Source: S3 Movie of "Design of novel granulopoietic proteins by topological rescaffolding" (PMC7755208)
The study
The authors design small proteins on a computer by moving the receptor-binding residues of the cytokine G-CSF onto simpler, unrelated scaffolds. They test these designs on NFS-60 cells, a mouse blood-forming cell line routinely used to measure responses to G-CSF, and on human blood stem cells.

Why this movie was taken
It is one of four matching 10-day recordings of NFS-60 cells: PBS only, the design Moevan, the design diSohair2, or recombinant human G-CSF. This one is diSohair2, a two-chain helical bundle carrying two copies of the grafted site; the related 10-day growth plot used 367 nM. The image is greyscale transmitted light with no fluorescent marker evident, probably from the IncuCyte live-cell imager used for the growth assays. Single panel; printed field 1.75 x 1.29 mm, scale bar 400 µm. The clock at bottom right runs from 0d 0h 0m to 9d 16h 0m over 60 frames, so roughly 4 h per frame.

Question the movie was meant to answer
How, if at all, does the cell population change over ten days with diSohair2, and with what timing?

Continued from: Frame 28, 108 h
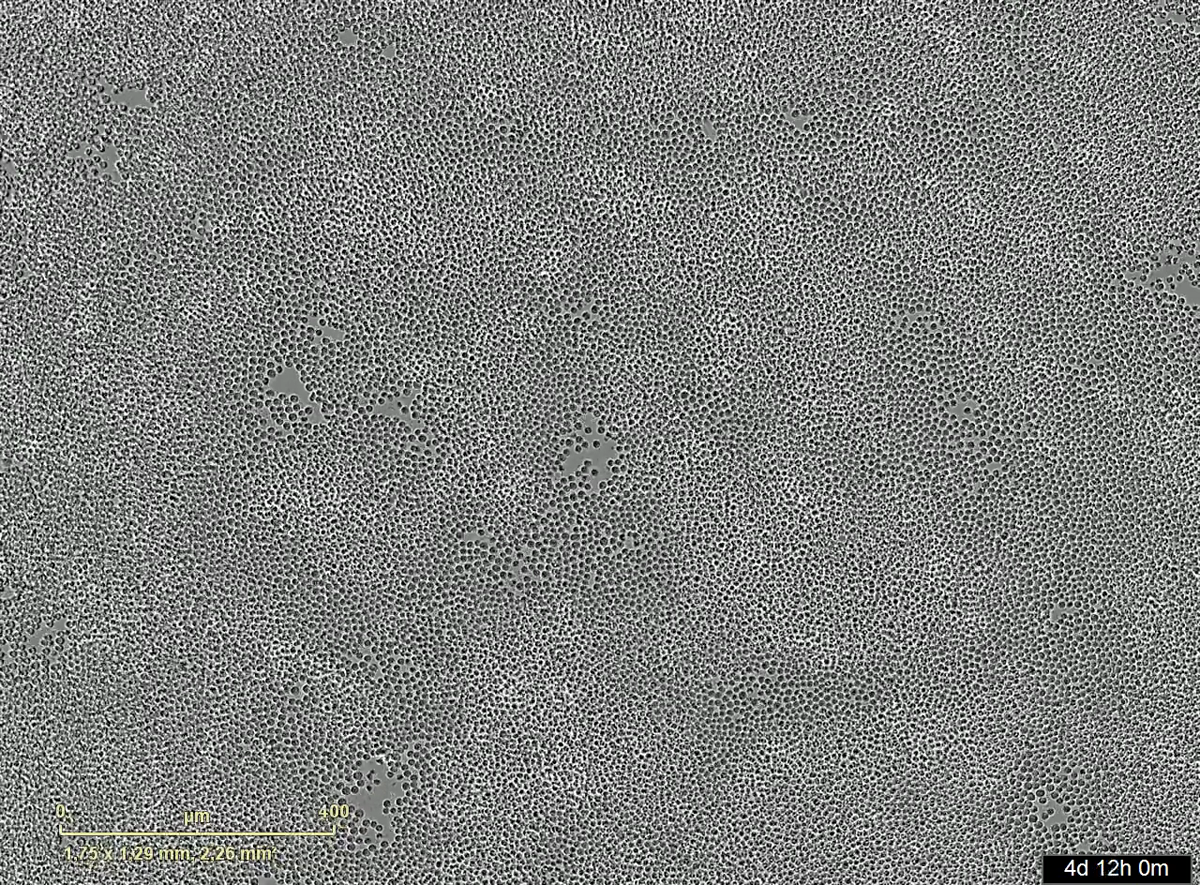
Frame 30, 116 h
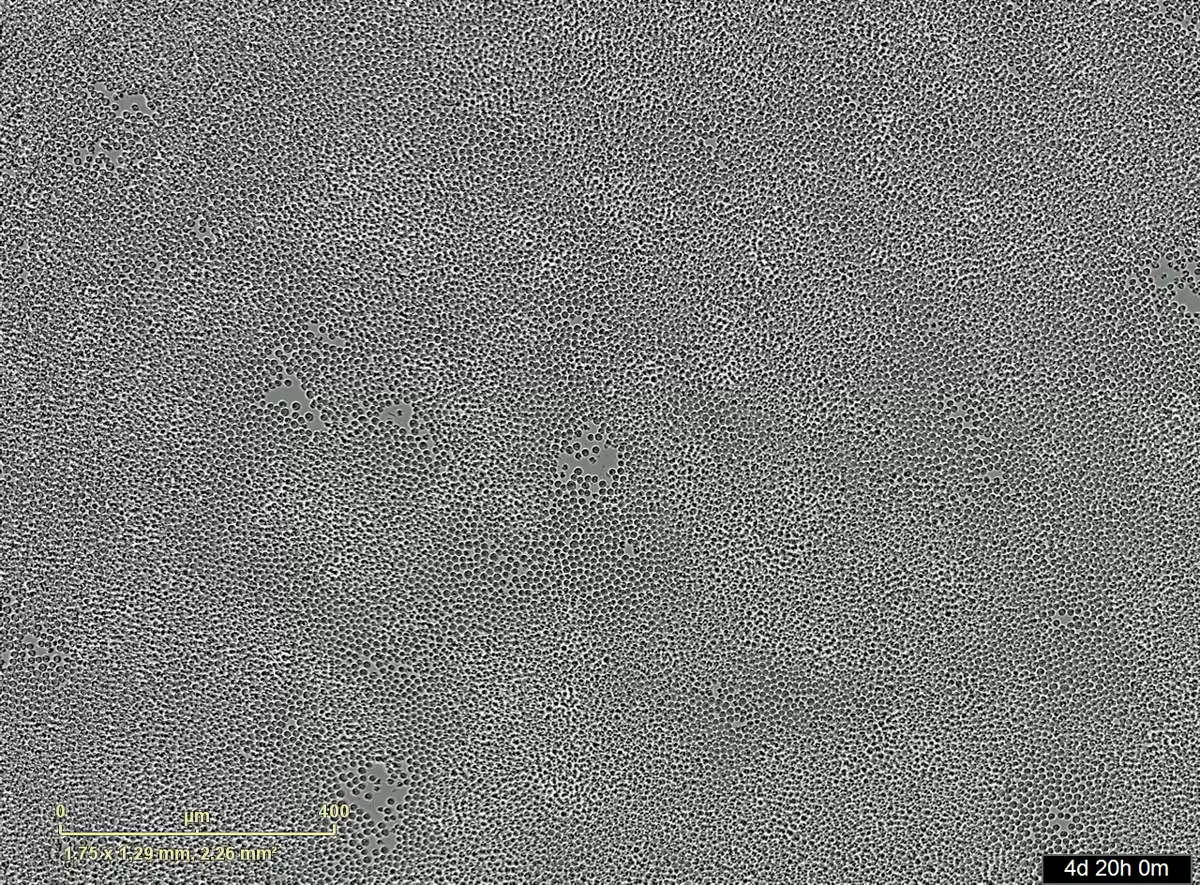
The NFS-60 population is closing the last of its lawn: bare floor falls by about another third in 8 h, much the same proportional pace as before, but from roughly 0.5% to 0.3% of the field, so any further growth is now largely hidden. Small gaps close, and the thinner area below the central gap fills with evenly packed round cells, while the largest gaps keep their places and much of their size. Cells loosely dot several of these openings without flooding them, so few detached cells seem to be settling there.

The crowded regions look more uniform, but a focus or contrast change could contribute, so this does not prove extra layers. Division may be slowing as well. A full lawn in an ordinary 96-well plate would hold roughly a million or more cells per millilitre, a density at which suspension cultures typically begin to exhaust nutrients and acidify their medium.

Cells around the gaps remain round and intact, apart from an occasional small irregular body, so survival appears sustained, consistent with continued diSohair2 signalling.

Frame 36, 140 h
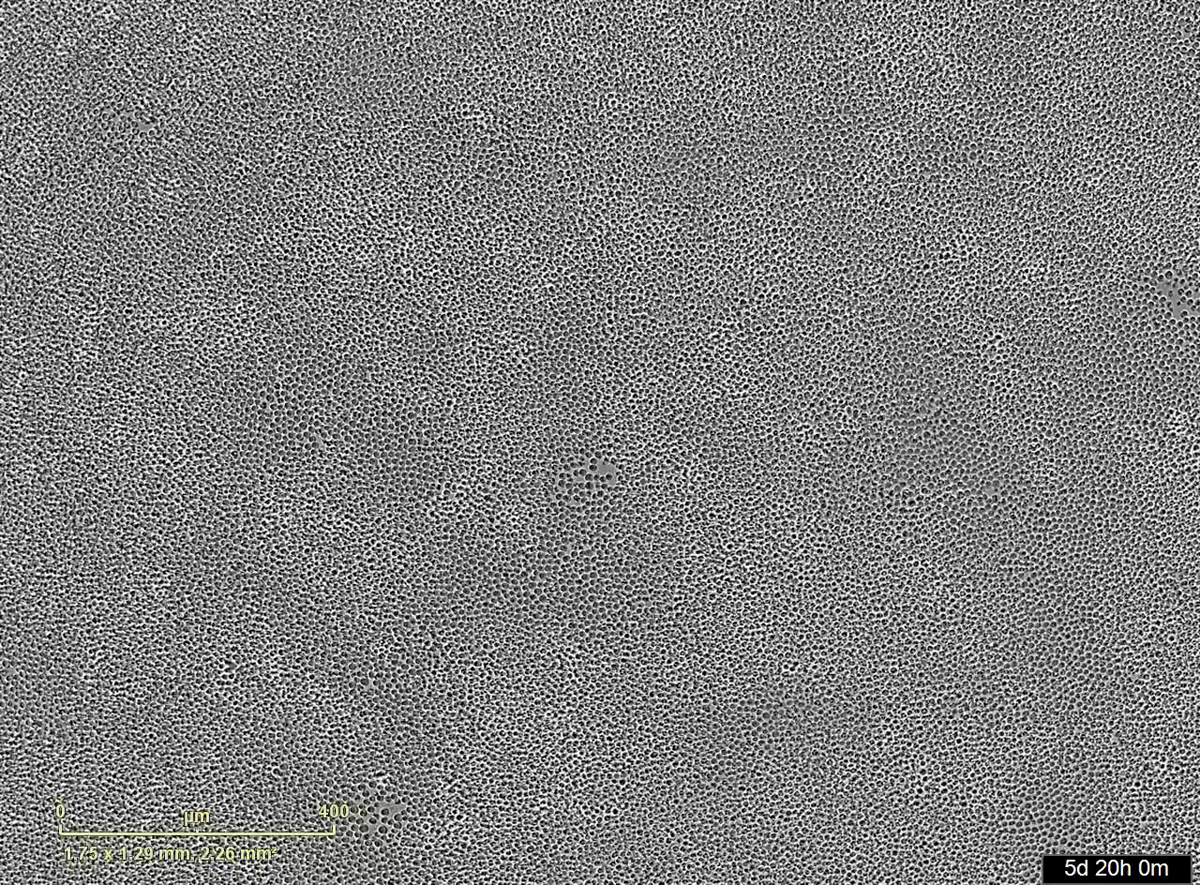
The NFS-60 lawn is now almost completely closed, so the population has kept adding cells to the floor, though little of its growth can still be seen. The gaps left of centre have filled. The central and lower ones shrink to slivers crowded with round cells, and a small opening at the field edge persists. Image compression degrades the frames between 116 and 140 h, so the seemingly abrupt closure at the end cannot be timed and was probably more gradual.

The packed cells sit only slightly closer together than at 116 h, by a few percent at about 10 µm apart. Most of the tightening happened earlier, while the layer was filling, so crowding explains it well. Smaller cells are also typical of dense cultures running short of nutrients and leaving the cycle, but so small a change is weak evidence for that, and a focus difference could contribute.

The cells remain mostly round, without obvious widespread fragmentation, so survival appears to hold almost six days in. This still fits continued diSohair2 stimulation, but buried dead cells would be missed.

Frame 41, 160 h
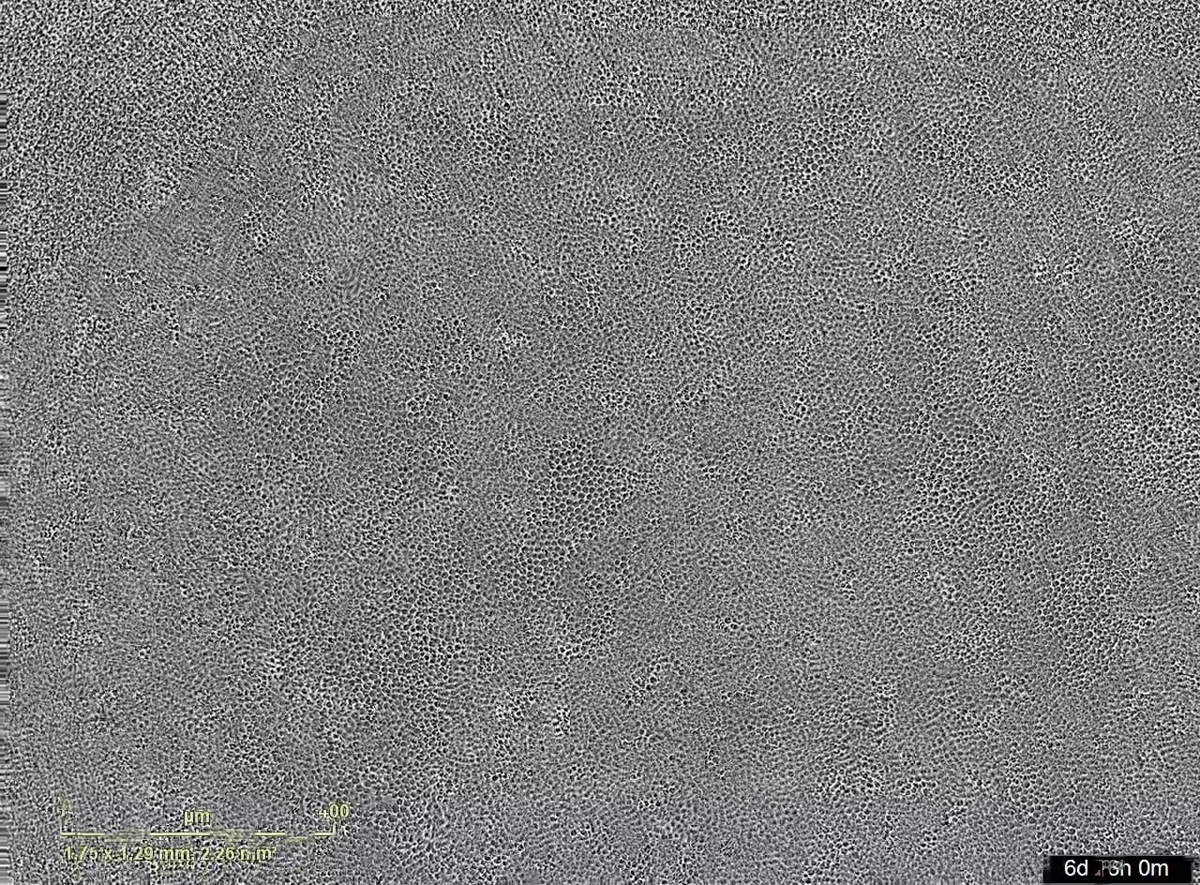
The NFS-60 population has closed the last of its lawn. The central opening is still just visible at 148 h, but by 152 h the central, lower and field-edge openings have all lost their bare floor and no clear gap remains. Sharp outlines at 152 h show closely fitted, mostly intact cells across the field: the former central gap has become part of a honeycomb that extends well below and to the side of it, while some surrounding regions look more jumbled, as expected where cells overlap. Soft, round cells probably press one another into this packing, without forming epithelial-type junctions.

Filling the last slivers took few cells, so it shows little about division rate. Growth may continue by stacking, or nutrient depletion and acidification may be slowing it. Compression smears outlines by 160 h, especially on the left; that blurring should not be read as lysis or overlap.

Where cells remain legible they look intact, and the lawn has not visibly thinned or broken up. Survival therefore appears to hold into day 7, consistent with continued diSohair2 signalling, although scattered or buried deaths would be missed.

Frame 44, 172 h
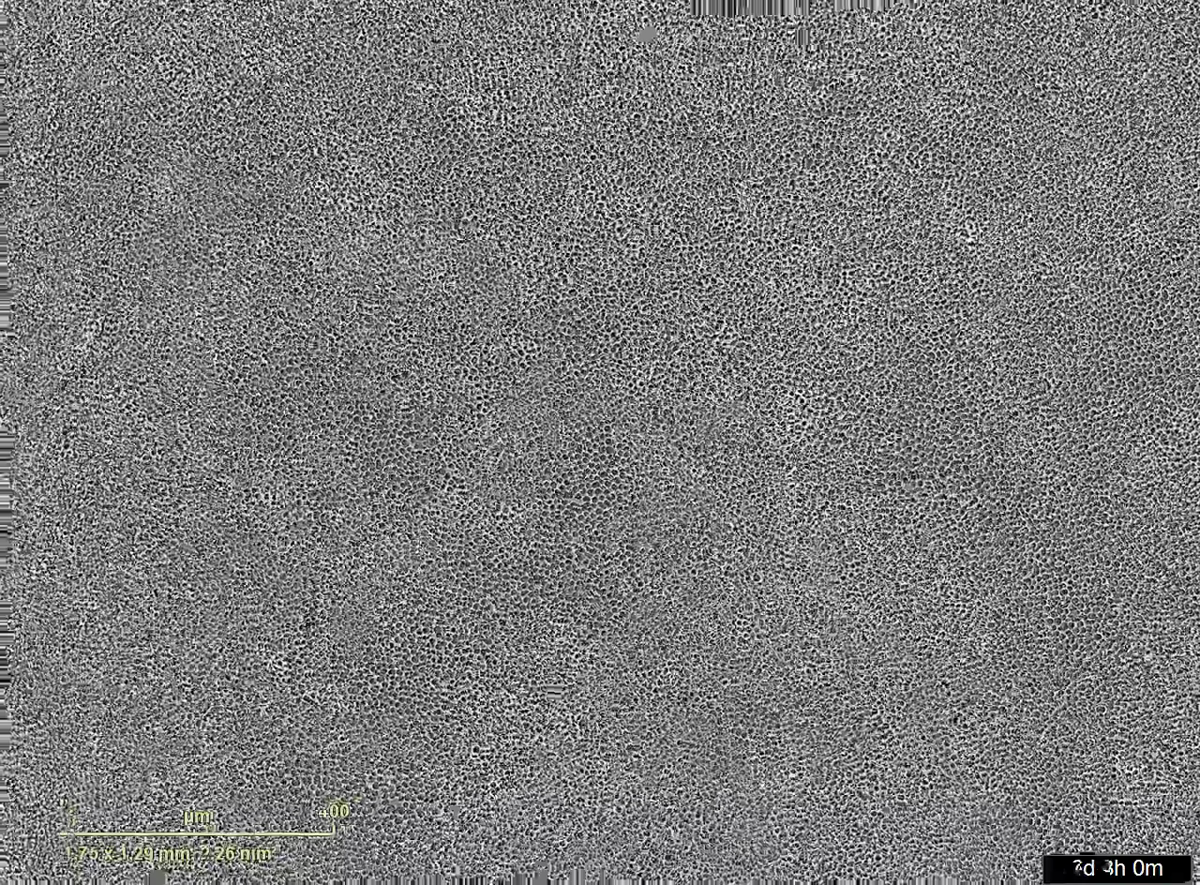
The NFS-60 lawn holds as a closed, living layer into day 8, with no measurable further growth. No gap reopens, and at 164 h sharper outlines return across the field, showing closely packed, mostly intact cells even where they had been smeared on the left. That confirms the smearing was compression rather than lysis, because lysed cells would not recover; the milder softening by 172 h probably has the same cause.

The honeycomb packing around and below the former central gap persists, so the cells there have been neither displaced nor loosened. The left side still looks more disordered, perhaps because cells lie at several depths there.

The population may be near a plateau, with slow division balanced by death or many cells out of cycle, but hidden stacking would look the same. Intact cells at this density still fit continued survival signalling from diSohair2.

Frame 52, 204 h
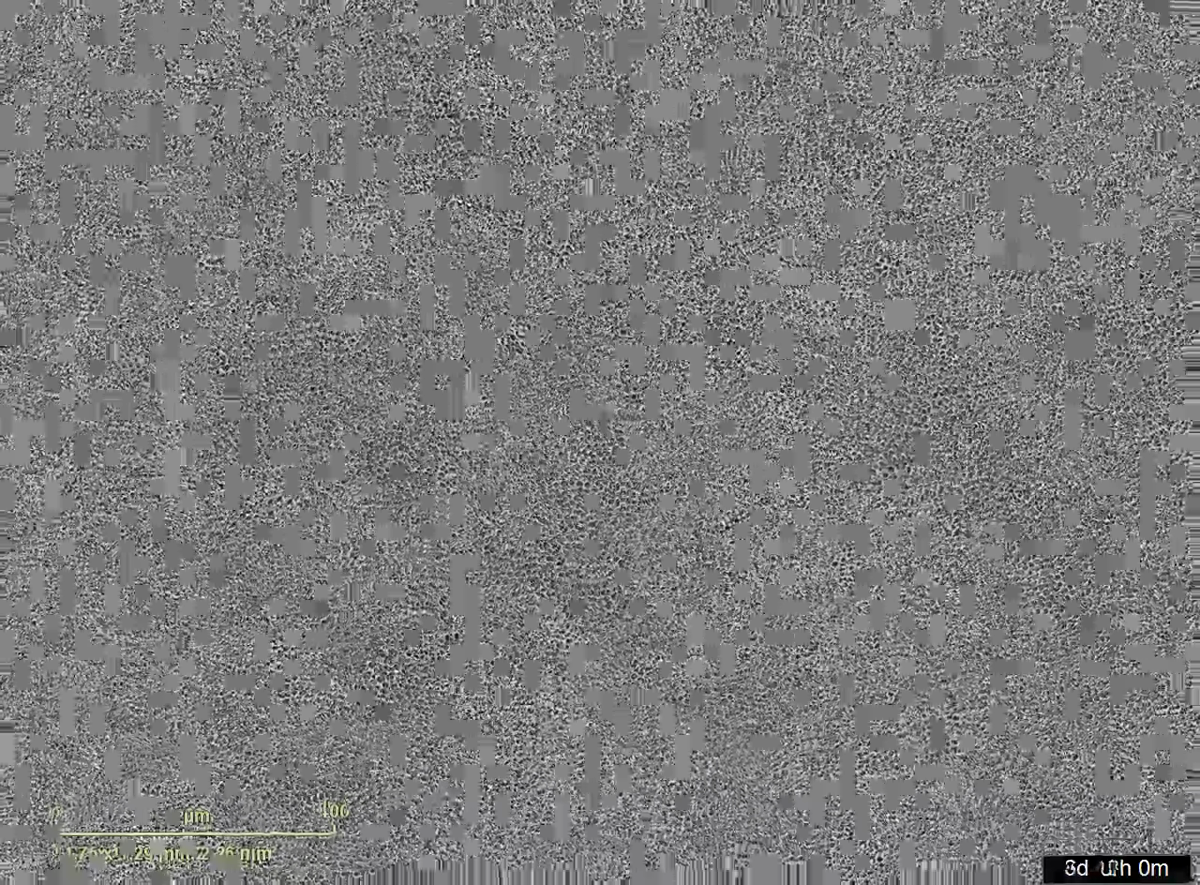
The NFS-60 lawn shows no change that can be trusted over these 32 h. It stays closed through at least 192 h, with close-packed cells still legible in places and the honeycomb regions near the centre and right holding their positions, so no large-scale detachment or retraction occurs through day 8. The flat rectangles at 200 and 204 h are compression blocks, not bare floor or lysed cells, and packed texture continues between them. Contrast fades steadily from 176 h, but where the packing can still be measured its spacing stays near 10 µm, so nothing shows the cells shrinking as they would if they starved or died; lost image detail could hide such a change.

The simplest reading is a crowded population near its plateau, probably limited by nutrients and acid more than by diSohair2, since designed helical bundles are often very stable. Survival signalling probably continues, but these frames cannot exclude rising scattered death, and at 200–204 h they add almost no evidence about individual cells.

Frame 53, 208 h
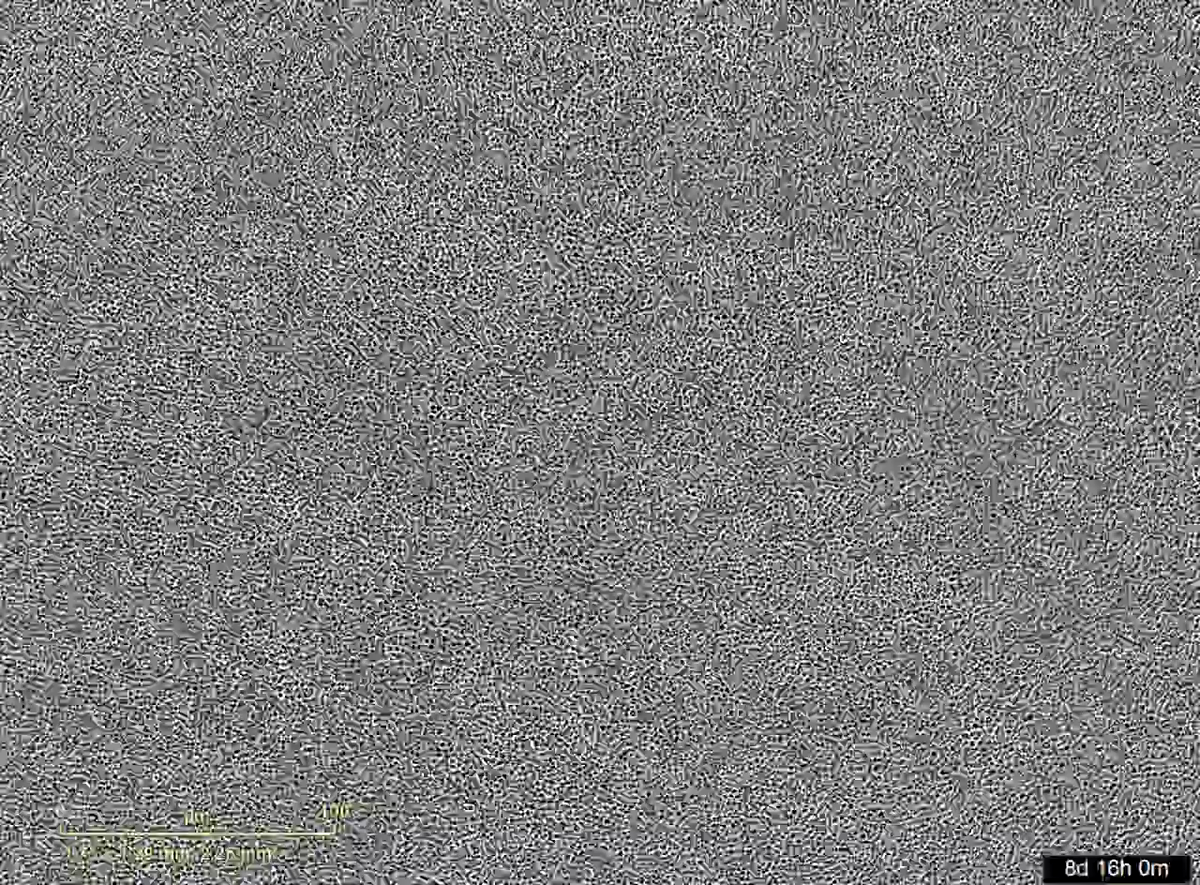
The NFS-60 population still covers the whole floor at 8 d 16 h, with no visible sign of the lawn collapsing or detaching. Packed texture returns everywhere the 204 h frame showed flat rectangles. This supports the earlier reading that they were compression, since cells could not have refilled so many sharp-edged holes in 4 h.

Where the texture is legible, small rounded units repeat at roughly cell-sized spacing, which fits close-packed cells better than a field of fragments. Compression still turns many outlines into stripes, so the greater evenness and contrast do not show new growth, and membrane integrity cannot be judged.

The population is probably still near its plateau, with little net growth and perhaps some turnover. Dead cells can stay in place in so crowded a layer, so persistent coverage is only weak evidence that diSohair2 is still sustaining survival; the stronger evidence remains the expansion over the first four to five days.

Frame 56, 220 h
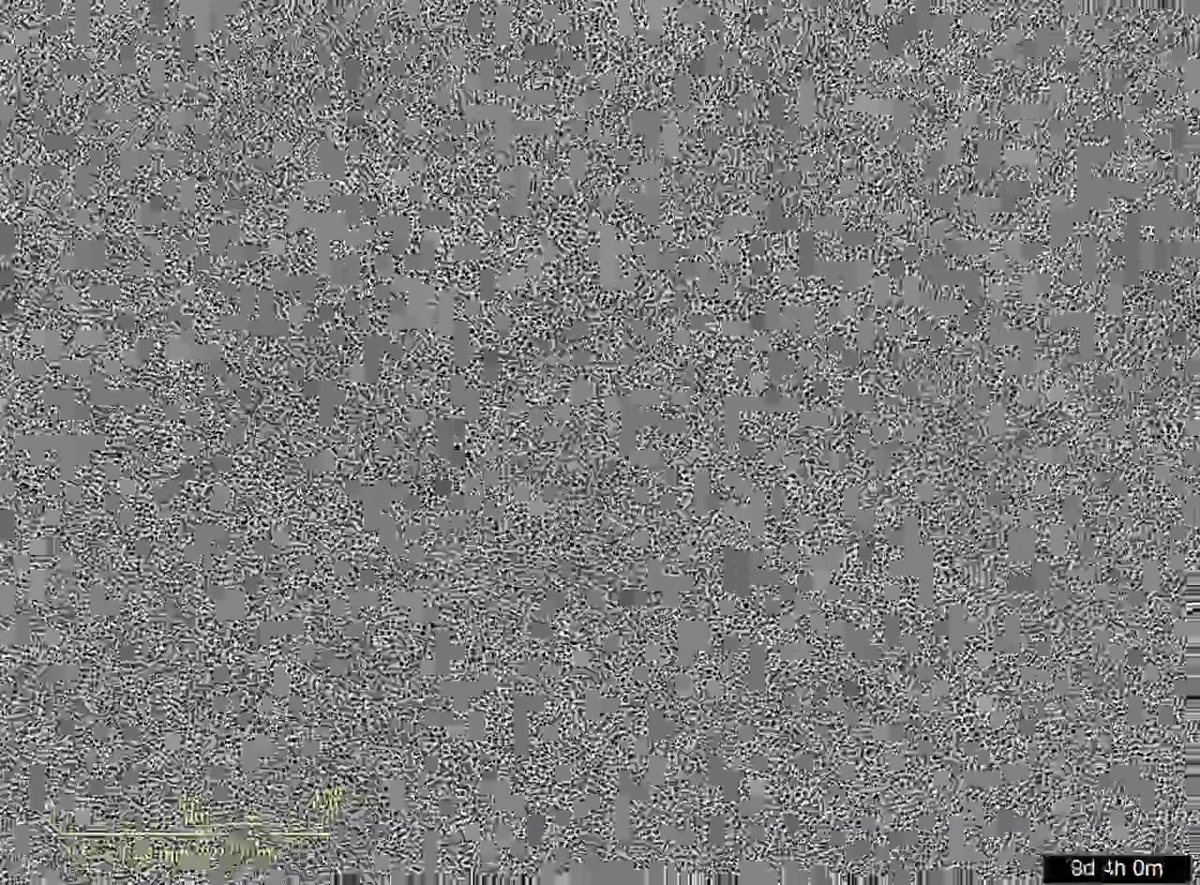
The NFS-60 population shows no change that can be trusted between 208 and 220 h. The flat, sharp-edged patches that multiply through the interval are compression blocks, as at 200–204 h, rather than holes left by dying or detaching cells. Cell-scale texture continues between them, so the lawn has probably not lifted off or broken up on a large scale. Even this is weak evidence, because the codec seems to carry old image content forward: the clock barely updates at 212 h and is garbled afterward. Apparently stationary texture therefore cannot show that cells are still, alive or out of cycle.

Into day 10, the likeliest state remains a crowded plateau, with nutrient shortage and acidification slowing division and probably causing some death, even if diSohair2 still engages its receptors. Slow turnover, hidden stacking or rising death in place would look the same here. The case for diSohair2 activity still rests on the earlier expansion and the PBS comparison.

